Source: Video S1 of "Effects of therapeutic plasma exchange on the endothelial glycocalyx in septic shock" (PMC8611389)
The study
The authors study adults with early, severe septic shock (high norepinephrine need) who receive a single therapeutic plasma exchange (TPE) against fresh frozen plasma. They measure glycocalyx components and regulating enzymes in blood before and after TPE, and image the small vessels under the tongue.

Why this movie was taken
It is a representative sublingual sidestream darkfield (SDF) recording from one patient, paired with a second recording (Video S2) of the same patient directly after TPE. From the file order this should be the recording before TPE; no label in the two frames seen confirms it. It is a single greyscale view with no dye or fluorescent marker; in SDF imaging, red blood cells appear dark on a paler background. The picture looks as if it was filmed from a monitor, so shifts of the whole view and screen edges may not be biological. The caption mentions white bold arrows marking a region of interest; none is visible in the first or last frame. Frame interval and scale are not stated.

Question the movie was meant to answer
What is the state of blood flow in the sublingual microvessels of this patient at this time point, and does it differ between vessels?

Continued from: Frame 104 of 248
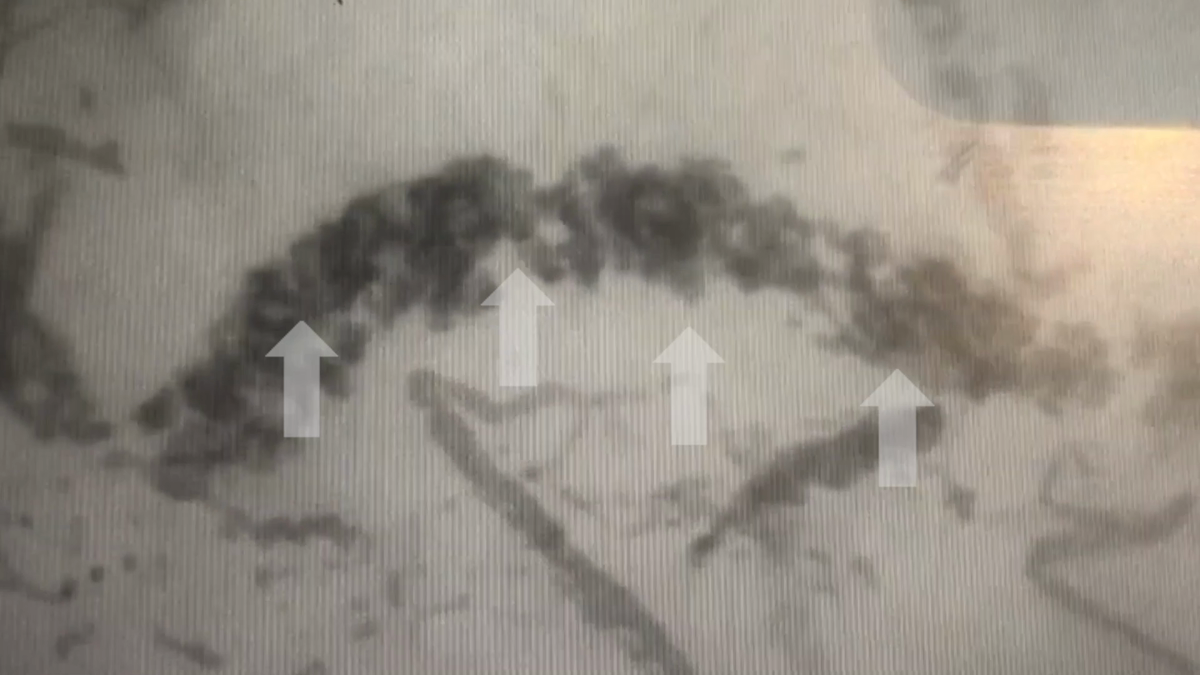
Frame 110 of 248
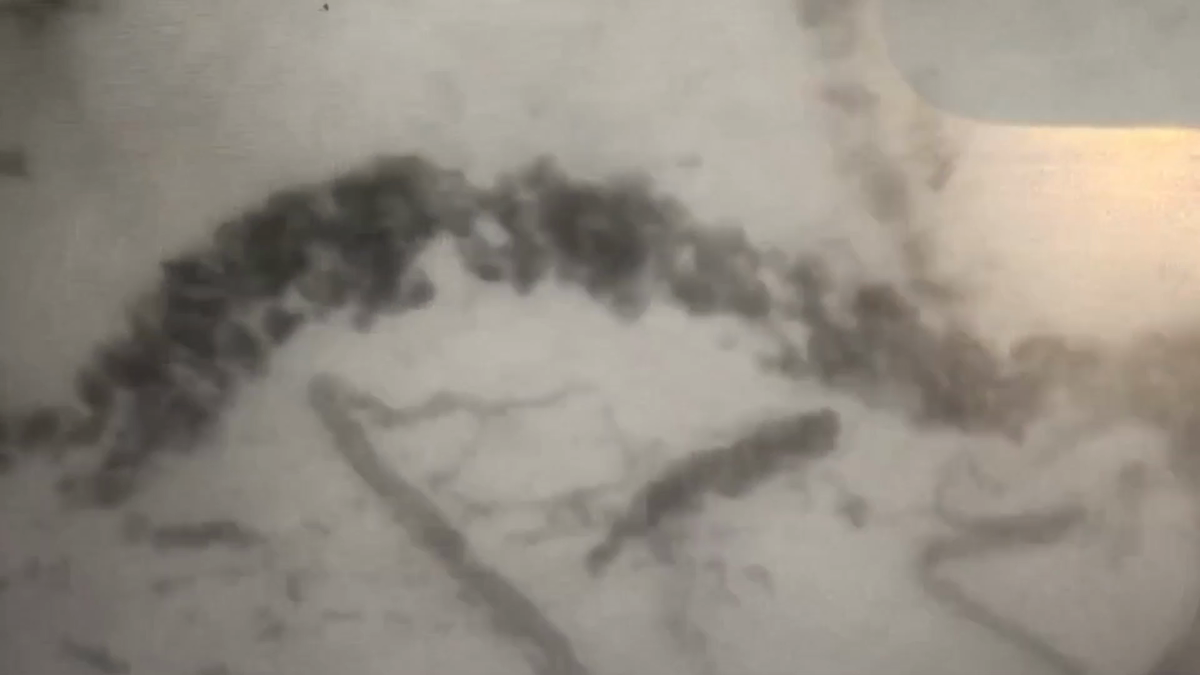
Blood in the arching vessel is moving downstream again after the second reversal. The red-cell clumps first hold nearly still with the neighbouring vessels. Then, as the tissue slides upstream, they gain about 0.3 vessel width at the crown and half near the outlet, making up about two-thirds of the previous slip. By the end they run faster than during steady flow, as if blood held back during the slip were released. The reversal and recovery accompany tissue slides in opposite directions. This links both to probe pressure or to breathing that moves tissue and blood together, rather than to a lasting rise in driving pressure.

From the upstream limb to the outlet, the aggregates move as one train and keep their order and plasma openings, so the to-and-fro shear has not dispersed them. Red-cell material now bridges much of the pale gap at the upstream bend, consistent with continued supply from that limb.

The side vessel descending to the outlet, less obscured by glare, still holds separate clumps that hardly advance here. The straight vessel's column restarts more slowly than the arch. Capillaries retain red cells, but their flow remains unresolved.

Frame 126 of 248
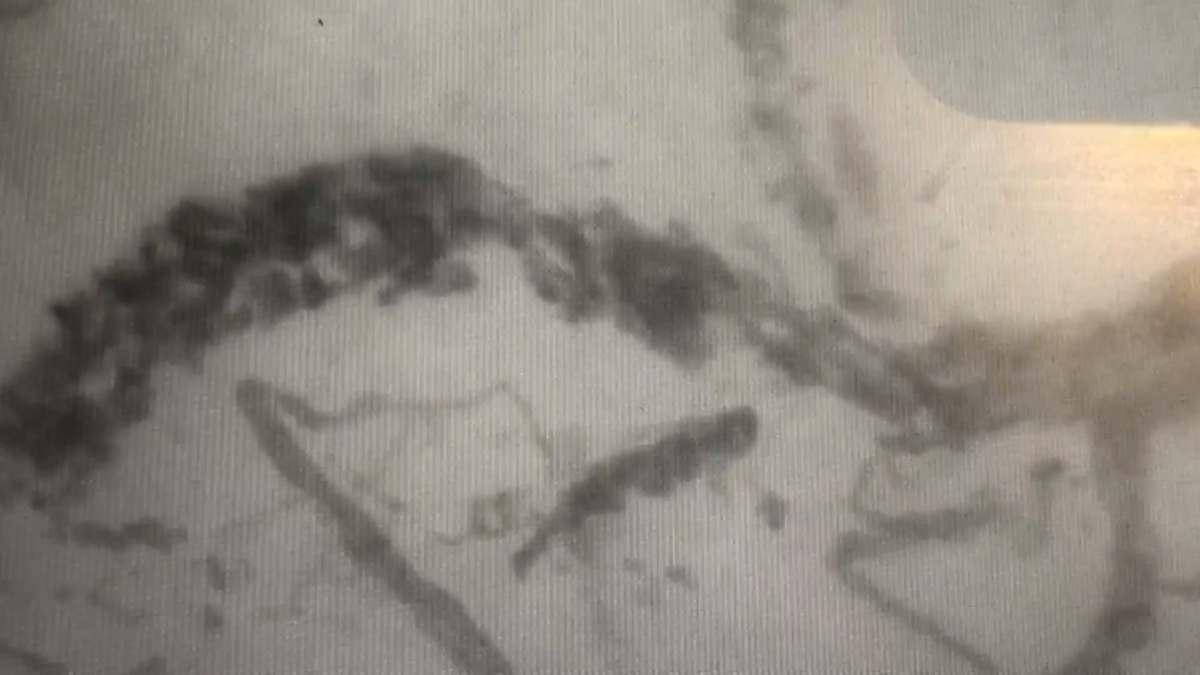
Blood in the arching vessel has entered a second spell of sustained forward flow, with no reversal. Relative to the straight vessel and short segment, the dark red-cell clump just past the crown advances about one and a quarter vessel widths. The rebound is fastest at first and settles to the earlier steady pace, and forward motion continues after the tissue stops sliding, so it cannot be put down to probe motion. A low but sustained driving pressure is again carrying the blood.

The dark clump stays cohesive, but the perforated aggregate behind it draws out into thin strands, and cells near the outlet align in long streaks beside plasma lanes. Stronger shear is apparently stretching weak contacts without dispersing the larger aggregates, as in the earlier forward spell.

In sharper focus, the short segment has a lobed edge rather than the smooth column I described, and the side vessel is beaded. Uneven red-cell packing therefore extends beyond the arch. Their flow differs: the short segment's lobes keep their places, so its column is almost stalled, while the side vessel's beads creep about a third of that vessel's width toward the outlet. The smooth straight and curved vessels move at roughly a quarter to a third of the arch's pace. Flow in the capillaries is still unresolved.

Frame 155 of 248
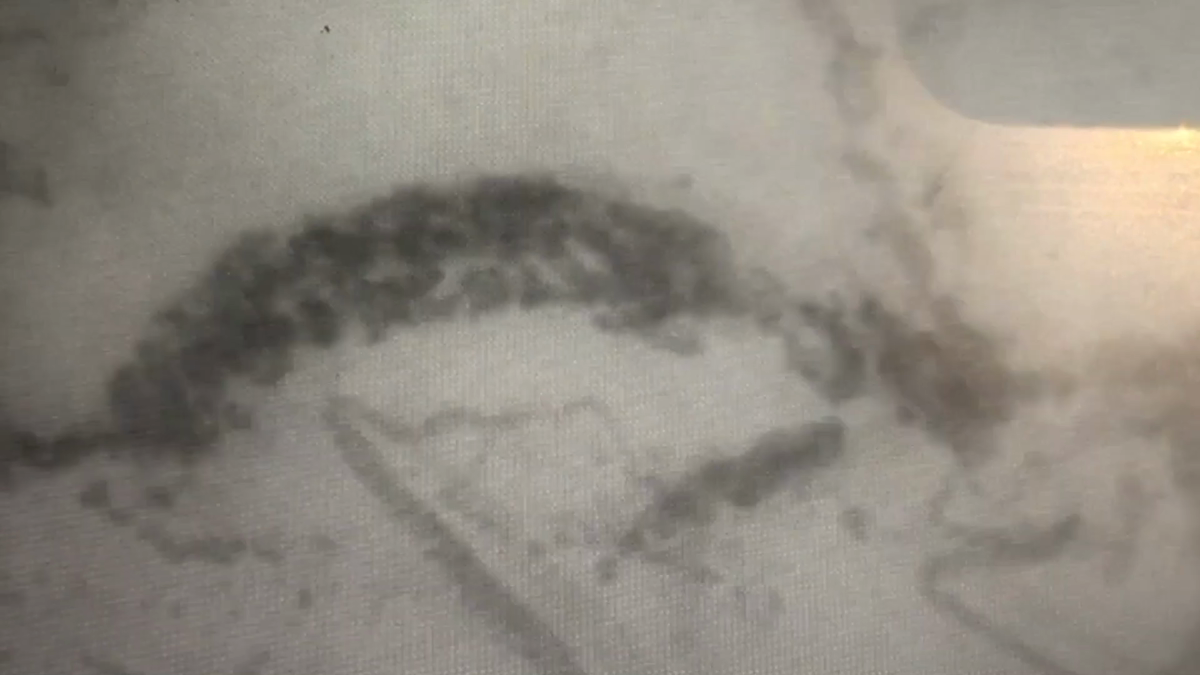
Blood in the arching vessel sustains its second forward spell, carrying the dark red-cell clump from just past the crown to the outlet. Relative to the straight vessel and short segment, this clump gains roughly one and a half to two vessel widths. Most of that accrues while the tissue is almost still, which confirms real flow independent of probe motion. In the last two frames the tissue slides downstream, and the clumps turn back by about a tenth to a fifth of a vessel width, although blur makes the amount uncertain.

The crown mass advances somewhat less than the clump ahead, so the train again lengthens toward the outlet, where the vessel narrows and the stream speeds up. The trailing aggregate keeps its central plasma opening, and densely clumped cells refill the crown. Forward transport thus moves aggregates onward without dispersing them, and blood still arrives already clumped.

The straight vessel's column also flows, away from its tip at close to the arch's pace, and the side vessel's clumps creep on toward the outlet. The short segment's lobes move only a small fraction of its width, so its blood is nearly stagnant. The thin capillaries fade with blur, which is not evidence of emptying; their flow remains unresolved.

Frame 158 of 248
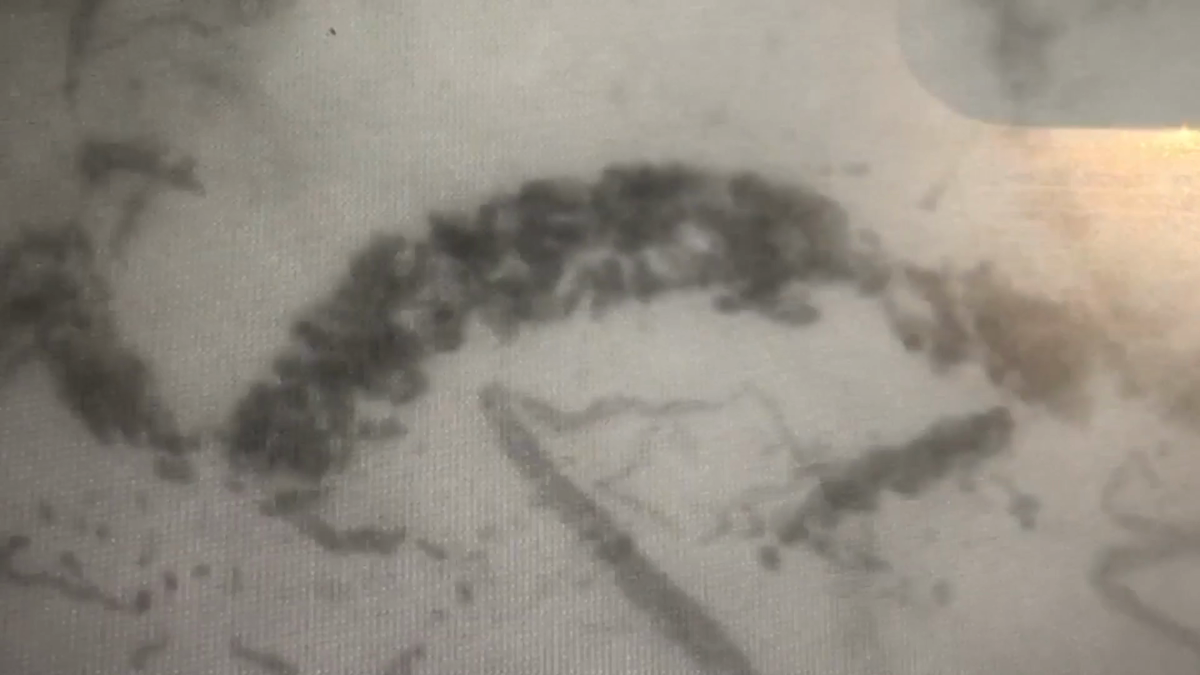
Red-cell clumps in the arching vessel run upstream in a third reversal. The straight vessel, short segment and capillary bend slide rapidly downstream together, while the clumps from the upstream limb to the crown fall behind by about a third of a vessel width and those near the outlet by more than half. The lag builds step by step with the slide, and the whole train shares it. The clumps retreat much farther than the arch's outline shifts, so most of this is true backflow rather than an effect of depth. Reversals now recur with each tissue slide at intervals of about 57 frames. Such regularity suggests a rhythmic cause, perhaps breathing that moves the tissue and raises venous pressure, although periodic probe pressure would act alike.

The aggregates keep their lobes and plasma openings. The limb returning to view is densely clumped, but the dark strand linking it to the arch thins at the bend, perhaps into a plasma-rich gap.

Sharper focus restores the fine capillaries, confirming they had not emptied. One runs from the straight vessel's tip toward the short segment and probably joins it, though its flow remains unresolved.

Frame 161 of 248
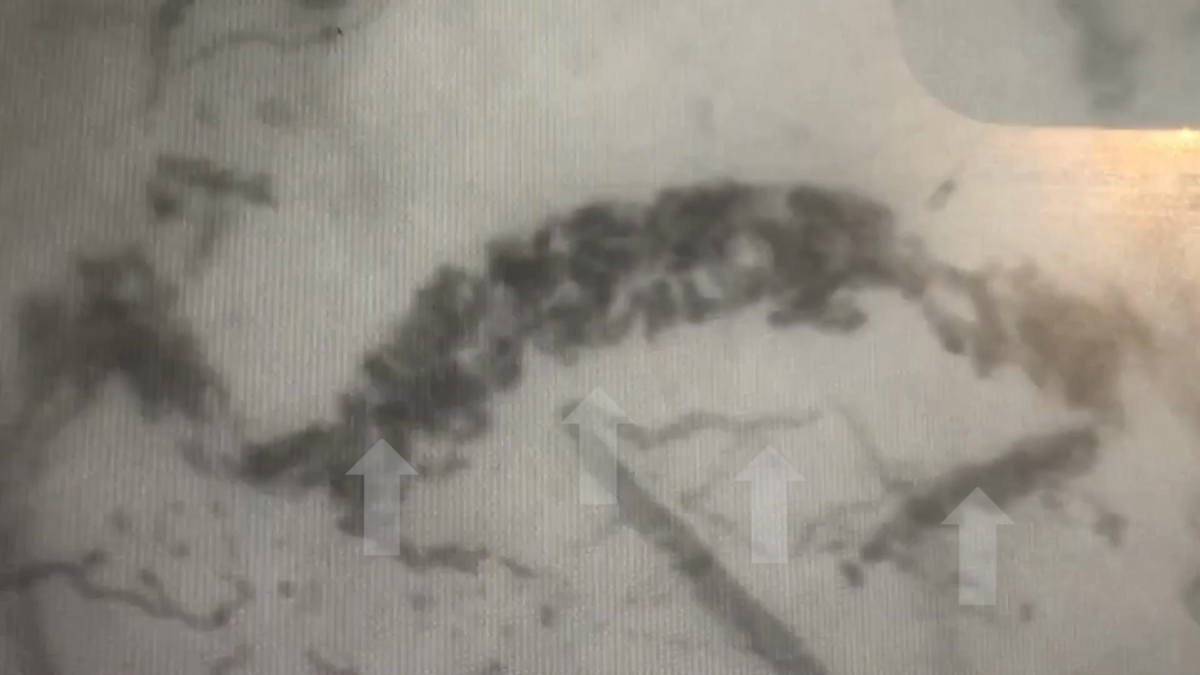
The third upstream slip in the arching vessel continues briefly and then nearly stops. As the tissue keeps sliding downstream, the red-cell clumps at the crown fall about another fifth to a quarter of a vessel width behind the straight vessel and short segment, and those near the outlet somewhat more. Most of this lag comes early, and as the slide slows the clumps almost keep step, again linking the slip to tissue motion.

At the upstream bend, red cells now form a tapered tongue across much of the plasma-rich gap, where the arch column previously ended bluntly. Relative to the straight vessel, this tongue extends upstream farther than the clumps behind the crown retreat. A simple depth difference would not readily reshape the column, so this adds to the case for real backflow, perhaps squeezed by the probe or pushed by raised venous pressure, although blur and tilt of the bend may exaggerate it.

The aggregates keep their lobes and plasma openings, so this reversal has not dispersed them either. The straight vessel's column has slowed to a halt or slight retreat, so it shares the event. The short segment and fine capillaries still hold red cells; no movement can be seen in them.

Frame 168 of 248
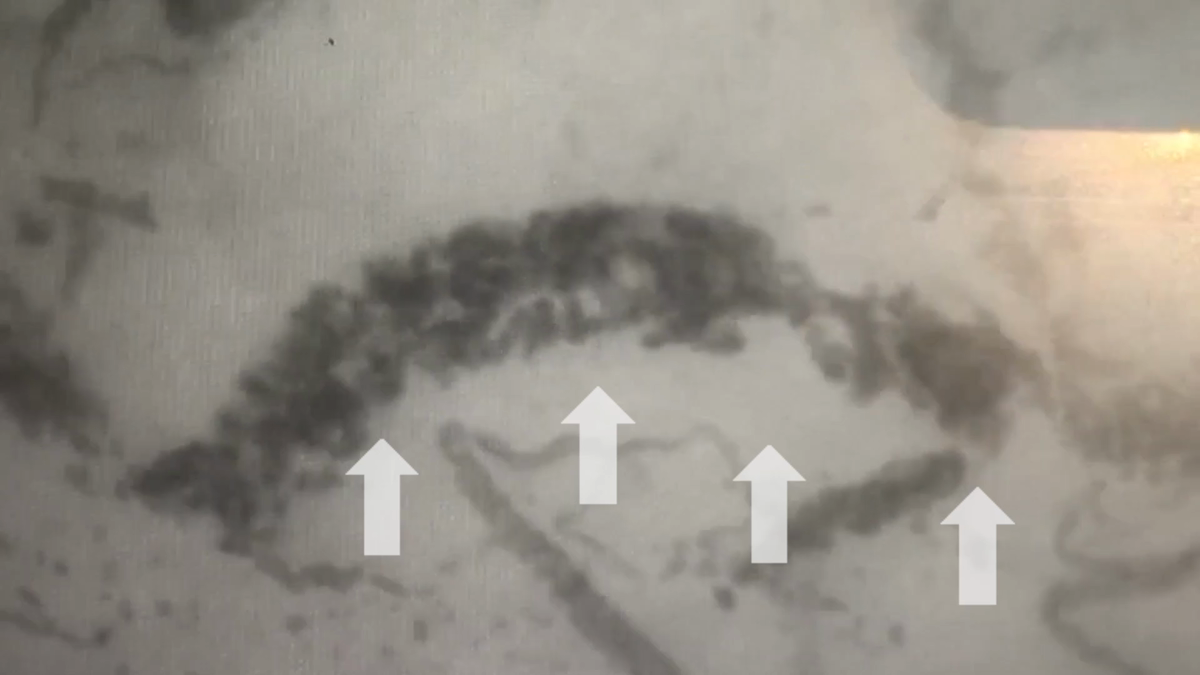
Blood in the arching vessel turns round. The red-cell clumps slip upstream by about another tenth of a vessel width while the tissue pauses, hang almost still, then regain that tenth as the tissue begins to slide back. Over the whole interval they therefore end almost where they began relative to the straight vessel, short segment and capillary bend.

The tissue slides upstream by roughly one vessel width, yet the clumps recover little of their third slip. A fixed depth difference should largely reverse with the slide, so this favours real backflow followed by a brief pause. The opposing pressure has probably eased only enough to let weak forward flow begin.

The tongue keeps its taper and the plasma-rich gap behind it stays open, so no refilling from the feeding limb is evident. The aggregates also keep their lobes and openings, as expected at minimal shear.

Downstream, smooth winding capillaries come into view with continuous red-cell columns, extending the contrast between vessels, though their flow remains unresolved. The straight vessel's faint column starts forward again toward the end.

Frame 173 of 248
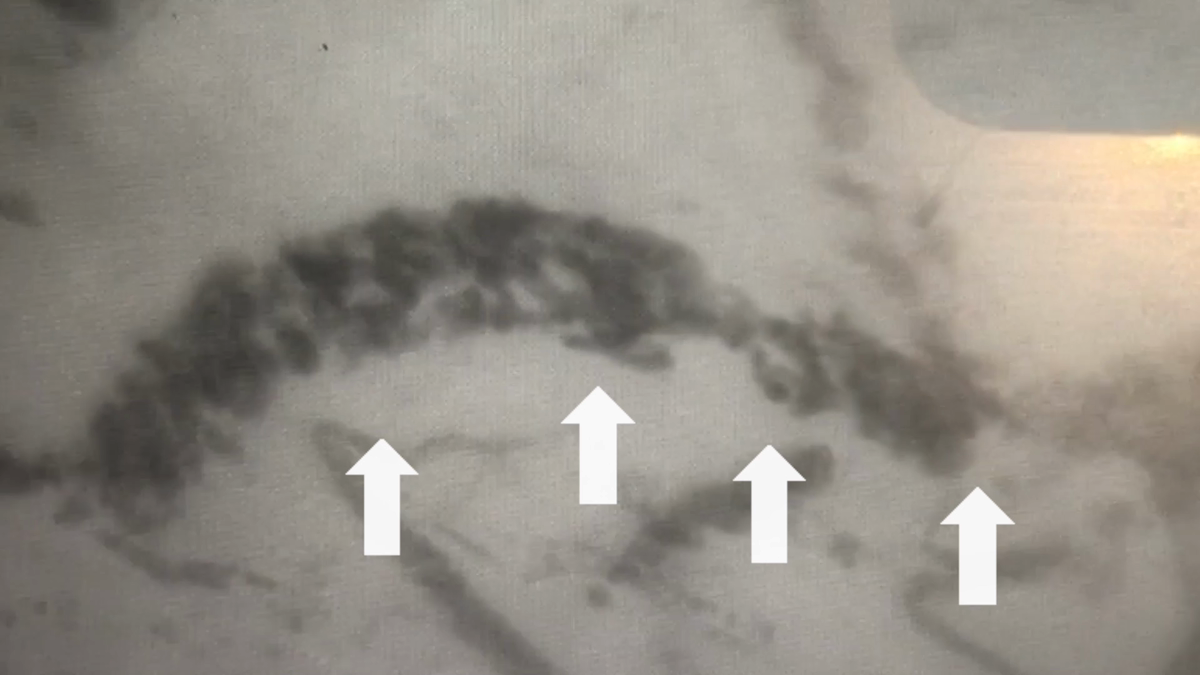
Blood in the arching vessel gathers speed downstream after its turn. Relative to the straight vessel and short segment, which slide upstream together, the red-cell clumps gain about 0.4 vessel width on the upstream limb and at the crown and 0.7 near the outlet. They gain from the start and quicken until they outpace the earlier steady flow, as after the second slip. This brings recovery to about three-quarters of the third slip. A fixed depth difference would not explain the delayed start or the uneven gain, so I favour real flow, released as the pressure opposing it eases.

The train lengthens toward the outlet, as in earlier forward spells, while the aggregates keep their lobes, plasma openings and order, so restarting flow has not dispersed them. At the upstream bend, the tapered tongue rounds off and a narrow dark strand now joins the arch where the plasma-rich gap lay. The feeding limb is probably supplying cells again, though the bend is blurred and partly out of view. Flow in the smooth vessels and capillaries cannot be followed through this rapid slide.

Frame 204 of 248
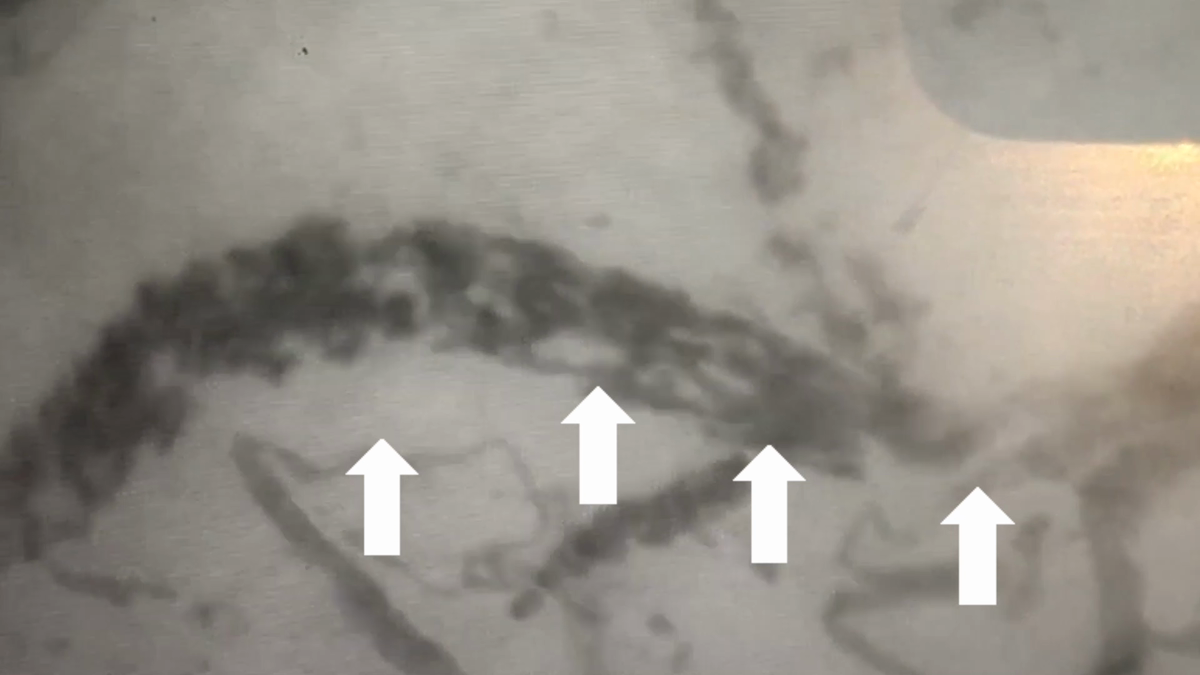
Blood in the arching vessel now settles into a third spell of sustained forward flow. Relative to the straight vessel and short segment, the dark, hooked red-cell clump past the crown advances about two vessel widths to the outlet. It gains steadily even after the early tissue slide eases, so this is real transport rather than probe motion. The pace resembles the second spell: driving pressure has returned to the same low level.

The outlet aggregates move on toward the confluence. The neck behind them thins to a strand, and the hooked clump then fills that space. Cells behind the clump align into strands around plasma openings that lengthen along the flow, while clumped blood refills the crown. Shear again stretches the aggregates without dispersing them.

The side vessel's clumps creep toward the outlet by most of that vessel's width, confirming that it drains there, at about a fifth of the arch's pace. The smooth curved vessel also carries faint irregularities toward the outlet, slower than the arch. The capillary from the straight vessel's tip can now be followed around a bend to near the foot of the short segment, supporting a connection. A small bead creeps from that foot toward the segment's body, whose lobes hardly move, so the segment is almost stagnant but not closed.

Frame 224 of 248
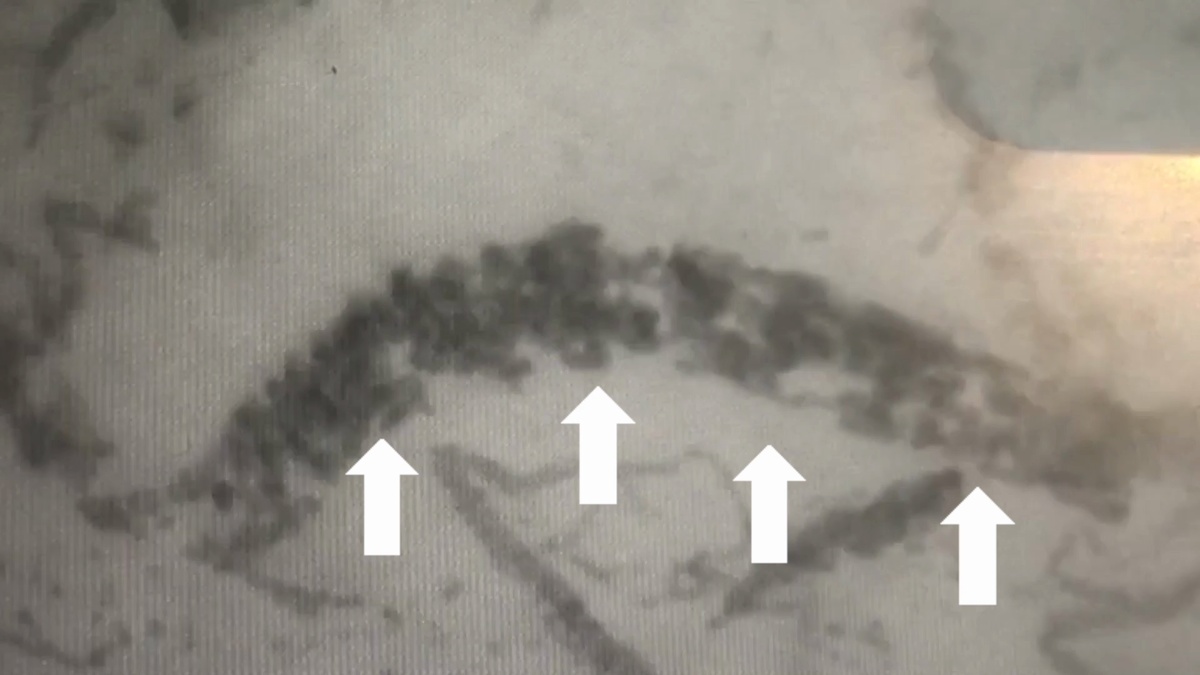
Blood in the arching vessel first continues its third forward spell, then slips upstream a fourth time. Relative to the straight vessel and short segment, the red-cell clumps gain about three-quarters of a vessel width at the crown, and more near the outlet, while the tissue is almost still. When the tissue then slides fast downstream, they lose about a third of a width at the crown and about 0.7 near the outlet, leaving a small net gain. The arch keeps its outline, so this is again backflow inside it. This fourth pairing of slide and slip starts some 65 frames after the third, near the earlier spacing, which again suggests a rhythmic cause such as breathing acting on weakly driven blood; probe pressure remains possible.

Near the outlet, red cells drawn into long streaks during forward flow now form rounded lobes around plasma openings. Aggregates probably relax and regroup as shear falls, which supports reversible aggregation, though motion blur exaggerated the streaks.

At the upstream bend, the strand of red cells tapers and stops short of the clumped feeding limb, reopening a plasma-rich gap; supply there is probably intermittent. The side vessel's clumps, which had been creeping toward the outlet, also halt or slip back slightly, so the event is not confined to the arch. Flow in the capillaries remains unresolved.

